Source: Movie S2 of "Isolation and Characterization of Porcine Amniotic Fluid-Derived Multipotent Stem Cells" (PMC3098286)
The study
The authors isolate fibroblast-like cells (pAF-MSCs) from the amniotic fluid of pig fetuses at day 35 of gestation, characterise their markers and growth, and test in culture which cell types they can form under different induction conditions.

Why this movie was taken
It belongs to the cardiac differentiation tests. In the main protocol, cells formed embryoid bodies in suspension for 5 days, were kept for 2 more days in medium with vitamin C, 5-aza or both (control: plain medium), then attached to a culture plate and grew in fresh medium for about 10 days. The movie shows one cell mass derived from pAF-MSCs. Which induction medium and exact day apply to this clip is not stated. It is a single greyscale transmitted-light view with no fluorescent marker mentioned. No clock or scale bar is visible in the supplied frames; the frame interval, playback speed and magnification are not stated.

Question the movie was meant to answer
Does the cell mass or its surroundings show any movement over time, and if so, where, and with what pattern and timing?

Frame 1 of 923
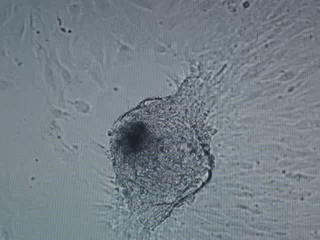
The embryoid body, an aggregate of mesenchymal-like cells from pig amniotic fluid, has attached to the dish and sent cells out around itself. Its core is many cells thick, so it absorbs and scatters the transmitted light; the darkest patch, off-centre, is probably its thickest or most compacted part, perhaps with dead cells inside, though no marker tells these apart. Smooth, sharp stretches of its margin suggest a surface held under tension, while at the two tapered ends the mass merges with cells on the plastic. On one flank, elongated fibroblast-like cells form a dense sheet of roughly parallel or fanning cells, as expected of outgrowth that pulls on its substrate and aligns; on the opposite flank cells are sparse and spread singly.

The test is whether any of these cells contract. In cardiomyocytes generally, action potentials admit calcium, which triggers sarcoplasmic release and sarcomere shortening, and gap junctions spread the beat so that a patch twitches together and relaxes, rhythmically. Fibroblast traction and migration are slower and do not repeat as a beat. One still frame shows an attached, apparently cohesive mass with anchored outgrowth, but neither beating nor cardiac identity; later frames must show whether movement is local, recurrent and distinct from whole-field drift.

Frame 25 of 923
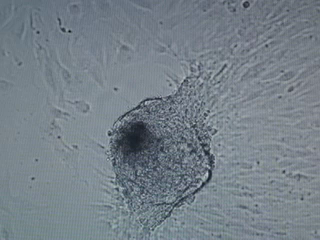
The attached body is mechanically quiet over this stretch: no part of it visibly shortens and relaxes. Its taut margin, the small rounded cell on its edge, both tapered attachments and the surrounding fibroblast-like cells keep their positions relative to one another. The dense core only changes slightly in shade and edge sharpness, without its boundary or neighbouring cells being drawn along, so this is better explained by video compression than by contraction.

The steady outline suggests that tension within the mass and its adhesions to the dish are in balance. This does not rule out contractile cells. Cardiomyocytes derived in culture often pause between beats, and a weak twitch deep in a thick aggregate could be damped by non-contracting neighbours. Because the frame interval is unknown, the quiet period cannot be given a duration; for now it serves as the resting baseline for judging any later twitch.

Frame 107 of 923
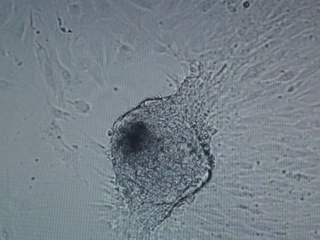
The embryoid body is quiet for most of this stretch, then begins to make small, reversible inward movements. Its shape holds until about frame 77. Around frames 83 and 95 its flanks and lower taper draw in slightly, shrinking its outline by roughly half a percent, and it loosens again after each. By the current frame it is shortening once more, which is why the free margin facing the sparse cells looks flatter. The inward shift involves most of the mass and is clearest in its lower half and lower taper, so it is not a local event at the free edge.

Brief pulls that release within several frames are what a small or poorly synchronised group of contractile cells would produce, while slow fibroblast traction would not reverse so soon. That is still a guess. The movements are faint, and the debris and flat cells around the mass also begin to shift a little, all in one direction, so stage, focus or medium disturbance could contribute. Repetition and larger amplitude are needed to separate these.

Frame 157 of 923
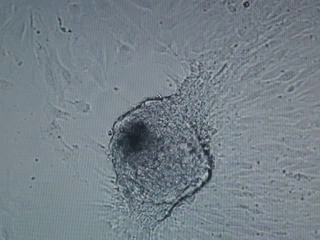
The embryoid body now shortens and releases repeatedly, and the pull at the current frame is the strongest so far in a series. Since frame 107 it has drawn in about seven times, near frames 109, 123, 130, 137, 145, 151 and 157, first about 14 frames apart and later about 6 to 8. In each pull both flanks move inward, the lower taper rises toward the body and the free margin becomes smoother and heavier. Between many pulls the outline comes back toward its resting shape. The outline shrinks by only about 1% even at the strongest pulls.

Convergence from several sides, recurring at this speed, fits coupled excitable cells twitching together and is far too quick for fibroblast traction. The unequal spacing suggests an immature or unsteady trigger. However, debris and flat cells far from the mass shift slightly in step with the pulls. They all move the same way rather than toward the mass, so it is not pulling them. A small vibration or focus change therefore accompanies each event and could exaggerate, or perhaps even mimic, shrinkage of a thick body. Beating is probable but not secure, and calcium was not recorded.

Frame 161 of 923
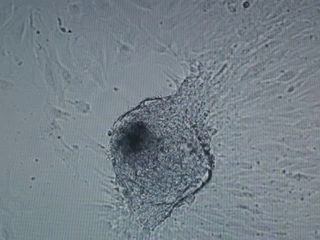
The embryoid body relaxes from the strong pull at frame 157. Two frames later about half of the shortening remains, and by the current frame it has gone. The lower taper slides back out along its dark edge, the flanks move outward, and the free margin beside the dense core loses its heavy outline. Shortening and release each take only a few frames, so this is a brief twitch followed by recoil rather than sustained tension.

In cardiomyocytes, relaxation follows when calcium is pumped back into the sarcoplasmic reticulum or out of the cell and myosin releases actin; here, stretched adhesions and elastic tissue probably help pull the mass back. Such a quick reversal makes slow fibroblast traction unlikely. The surrounding cells and debris do not expand or shrink, but they slip back together by a small amount as the mass relaxes. Movement of the dish or a change of focus therefore took part and cannot be dismissed. Even if the twitch is entirely biological, cardiac identity does not follow, since other muscle-like cells can also contract.

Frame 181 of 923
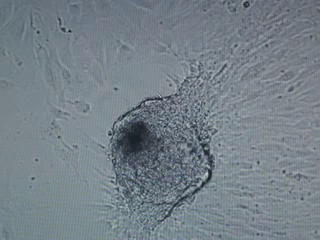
The embryoid body keeps twitching, with three more pulls in this stretch, near frames 165, 173 and 181, about 8 frames apart. It regains its resting outline between them. At the current frame it is caught shortened: the shoulder near the upper taper is darker, the tip of the lower edge is less distinct and drawn up, and both flanks have moved slightly inward. The surrounding fibroblast-like sheet is not compressed or tugged toward the mass.

The fairly even spacing suggests a trigger that recovers and fires again, as when pacemaker-like cells depolarise slowly after each beat, but no electrical or calcium signal is recorded here. The present pull is smaller than the one at frame 157, which could mean that fewer cells joined in or that each shortened less. As before, distant debris shifts slightly in a common direction with the pulls, so a vibration or focus contribution remains possible.

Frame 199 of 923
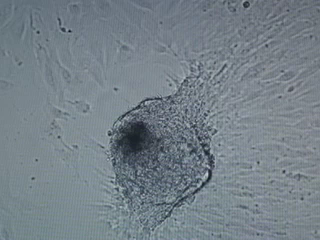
The embryoid body releases the pull seen at frame 181 within a few frames, then shortens again from about frame 189. This time it stays partly drawn in until about frame 197 instead of recoiling at once, with an unevenness that suggests two pulls running together. By the current frame it has let go: the lower tip is distinct again, the shoulder has lightened and the flanks have moved back out.

A prolonged or doubled contraction would be expected if a second excitation arrived before relaxation was complete, or if separate groups of cells in the mass fired slightly out of step. Neither can be told apart without calcium imaging. The full return to the resting outline shows that the tissue and its adhesions recoil elastically, whereas steady fibroblast traction would tend to leave the mass progressively displaced. The surrounding sheet is not drawn inward.

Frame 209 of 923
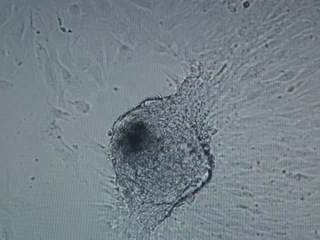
The embryoid body contracts again strongly, peaking near frame 203, loosens only partly, and is shortening once more at the current frame. The pull at frame 203 almost matches the one at frame 157: both flanks move in, the lower taper rises and the free margin thickens. The lower tip is fainter now because the taper is being drawn up, as it was at frame 181.

Two pulls this close, with incomplete release between them, mean that the mass spends most of this short stretch under tension. If excitable cells drive it, the second excitation probably comes before the first contraction has fully ended. The outgrowth around the mass again holds its shape, so any force is either confined to the mass or resisted by firm adhesions to the dish. Distant debris still shifts slightly with each pull, so the movement is not cleanly separated from vibration or refocusing.

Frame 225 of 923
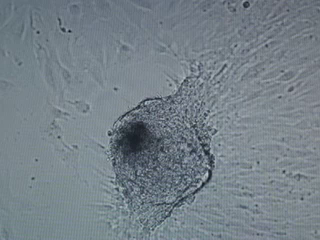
The embryoid body completes the pull that was building at frame 209, peaking near frame 211, then relaxes and makes one weaker pull near frame 219 to 221. At the current frame it is back at rest: the margin beside the core is thin, the lower taper is crisp and extended, and the flanks have returned to their earlier positions. The clarity of the lower tip follows the state of the mass, blurring when it shortens and sharpening when it lets go.

The last pull has only a little over half the amplitude of the one before it. Fewer coupled cells taking part, or weaker calcium release in each, would both give a smaller twitch; so would a smaller share of any whole-field disturbance. The anchored sheet is not tugged, and complete recovery again points to an elastic mass held firmly by its adhesions.

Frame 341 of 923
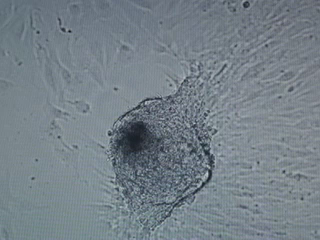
The embryoid body becomes less active, with small pulls separated by longer rests. After one near frame 231 it is quiet for about 40 frames, then shortens weakly near frames 271, 287, 295, 305 and 315, and is quiet again to the current frame. None of these pulls reaches the amplitude seen at frames 157, 203 or 211; the outline shrinks by roughly half a percent and then returns.

Activity that comes in bouts, with quiet gaps and unequal intervals, is an irregular pattern. Cells with an unstable pacemaker, or a small excitable group whose signal often fails to spread through poorly coupled neighbours, could produce it. So could intermittent disturbance of the dish, since distant debris shifts with these pulls as well. The mass shows no gradual compaction or spreading, so steady traction and adhesion remain balanced on this timescale, and the fibroblast-like sheet is not drawn inward.

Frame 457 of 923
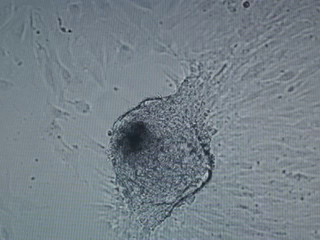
The embryoid body has its longest rest here, then resumes very weakly. It holds its resting outline, with only a trace of movement, until about frame 420. Small pulls follow near frames 425, 447 and 451, and at the current frame the mass is slightly drawn in again. Each shrinks the outline by less than half a percent, close to the limit of what can be distinguished.

The fine processes that fan from the flank facing the sparse cells, probably thin cell extensions anchoring the mass to the dish, are not visibly straightened or dragged. The pulls are therefore too small or too brief to load them visibly, or the attached edge is well shielded. About 100 frames with almost no activity, followed by renewed activity without any visible change in the mass, argues against a steady pacemaker. An excitable group that falls silent and restarts would fit, as would renewed small disturbance of the dish.

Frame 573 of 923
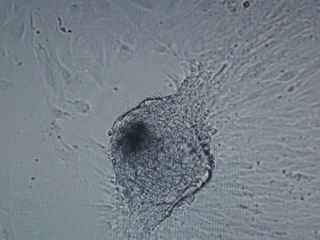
The embryoid body is active again, with about eight pulls in this stretch. Weak ones occur near frames 469, 477 and 485. After a pause the mass settles into a slightly shortened state from about frame 515, and clearer pulls follow near frames 545, 553 and 561. At the current frame it is caught shortened: the free margin is smoother and heavier, and the lower tip is less distinct.

Within each cluster the pulls are about 8 frames apart, the spacing seen during the strong bout around frames 137 to 181, although they are weaker. A preferred interval that returns after silence would be natural for cells with their own refractory and recovery times, but unequal gaps between clusters mean that the rhythm is not sustained. The slight standing shortening could be raised resting tone, or a small lasting change of focus, because the surrounding field is slightly displaced at the same time. The sheet is not pulled inward.

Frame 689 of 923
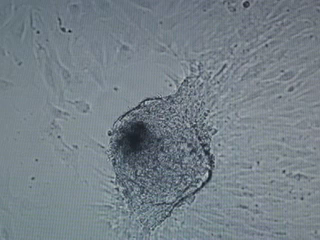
The embryoid body first relaxes fully, by about frame 590, then twitches again with clear pulls near frames 601, 621, 641 and 661 and smaller ones near 645, 669 and 687. The four main pulls are about 20 frames apart, and the one near frame 661 is the strongest since the bout around frame 200. In it the flanks converge, the lower taper rises and the free margin smooths. At the current frame the mass has nearly regained its resting outline.

The more even spacing of the main pulls is the closest approach to a slow rhythm in this part of the movie, although smaller pulls break it up. Slower firing at larger amplitude would fit cells that recover more fully between beats, but that is a guess. The mass returns each time without tearing away or compacting, as an elastic aggregate held by firm adhesions should. Distant debris moves slightly and in one direction with these pulls too, so they do not by themselves prove contraction.

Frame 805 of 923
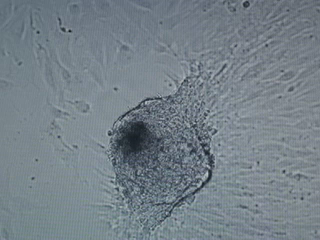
The embryoid body continues with weak, widely spaced pulls, near frames 695, 725, 757, 769 and 793. The clearest, near frame 769, shrinks the outline by about half a percent; the others are smaller. The intervals range from about 12 to 32 frames, and the mass relaxes between pulls. At the current frame its outline is close to rest, with at most a slight shortening.

Compared with the stronger pulls near frames 601 and 661, both amplitude and spacing have become less favourable to a steady beat. Sparse excitation that recruits only part of the mass could explain this, since non-contracting neighbours would damp a small group of active cells. The fibroblast-like sheet and the fine anchoring processes are not pulled toward the mass. Small common shifts of the surrounding field accompany the clearer pulls, so the weakest ones cannot be separated from disturbance of the dish.

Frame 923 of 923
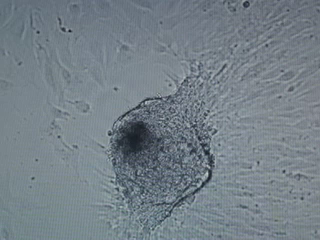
The embryoid body ends the movie with a renewed and more prolonged shortening. After faint pulls near frames 807, 815 and 855 it rests until about frame 877, then draws in from about frame 881, with its strongest pull near frame 889 and another near 893. It stays partly shortened to about frame 900, shortens again near frame 909, and at the end has loosened without fully regaining the outline it had just before frame 881.

Fused, incompletely relaxed twitches would fit closely spaced excitation or a rise in resting tension. However, the whole surrounding field also steps sideways at frame 881 and stays displaced, so movement of the dish or a change of focus contributes here and may account for part of the lasting change. The sheet itself does not contract.

Cardiac identity would need separate evidence: beats synchronous with calcium or voltage signals, plus organised sarcomeres. Proteins alone would not suffice, since amniotic fluid stem cells in another study expressed cardiac troponin T yet did not contract spontaneously (PMC6349909).

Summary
A mass derived from pig amniotic-fluid cells, probably an embryoid body, is attached to the dish at both tapers. An aligned fibroblast-like sheet lies on one flank and sparse cells on the other. The mass is quiet until about frame 77, then makes roughly 50 small, reversible inward movements over the rest of the movie. In each, the flanks converge, the lower taper rises and the free margin smooths, shrinking the outline by about 1% in the strongest and less than half a percent in the weakest. Shortening and release usually take only a few frames. The strongest bout runs from about frame 109 to 231, with peaks at 137, 157, 203 and 211. Activity then fades, nearly stops between about 315 and 420, returns weakly, and strengthens near 601, 661 and 889. There is no clear lasting compaction or spreading.

These are probably beats of excitable cells, but this is not secure. Debris and flat cells far from the mass shift slightly in step with them.

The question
Yes, the mass moves, recurrently and irregularly, mainly in its lower half, lower taper and flanks. In the strong bout the intervals are mostly 6 to 14 frames, often about 8; later, pulls come in clusters or some 12 to 40 frames apart, with one gap of about 110. No rate in seconds can be given. The surrounding cells do not shrink or get pulled toward the mass; they only shift together in one direction, by much less than the mass's lower half. That common shift predicts most of the timing of the mass's movement, so vibration or refocusing contributes and could mimic some shrinkage of a thick body. Convergence from opposite flanks favours real contraction but does not prove it. Cardiac identity is not shown.

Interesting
First, the mass converges while the sheet keeps its shape. Contractile cells may be confined to the mass, or firm adhesion may hide strain outside it; alternatively, only a thick body shows the effect of refocusing. Moderate confidence in the pattern, low in its cause. Bead markers in the dish, calcium imaging, and a test with a myosin inhibitor such as blebbistatin would separate these.

Second, activity comes in bouts with a recurring interval near 8 frames and long silences. An unstable pacemaker or poor coupling could explain this, but so could intermittent disturbance. In the paper's fast-beating movie, changes in the width of the mass likewise go with shifts of distant debris, so that movie does not settle the matter. Voltage or calcium recording would.

Third, outgrowth is dense and aligned on one flank but sparse on the other. Traction from the mass may orient cells, or local density and attachment history may. The asymmetry is clear, its cause a guess; follow outgrowth from attachment and inhibit myosin, while checking whether beating cells, identified by calcium activity and troponin staining, favour one flank.

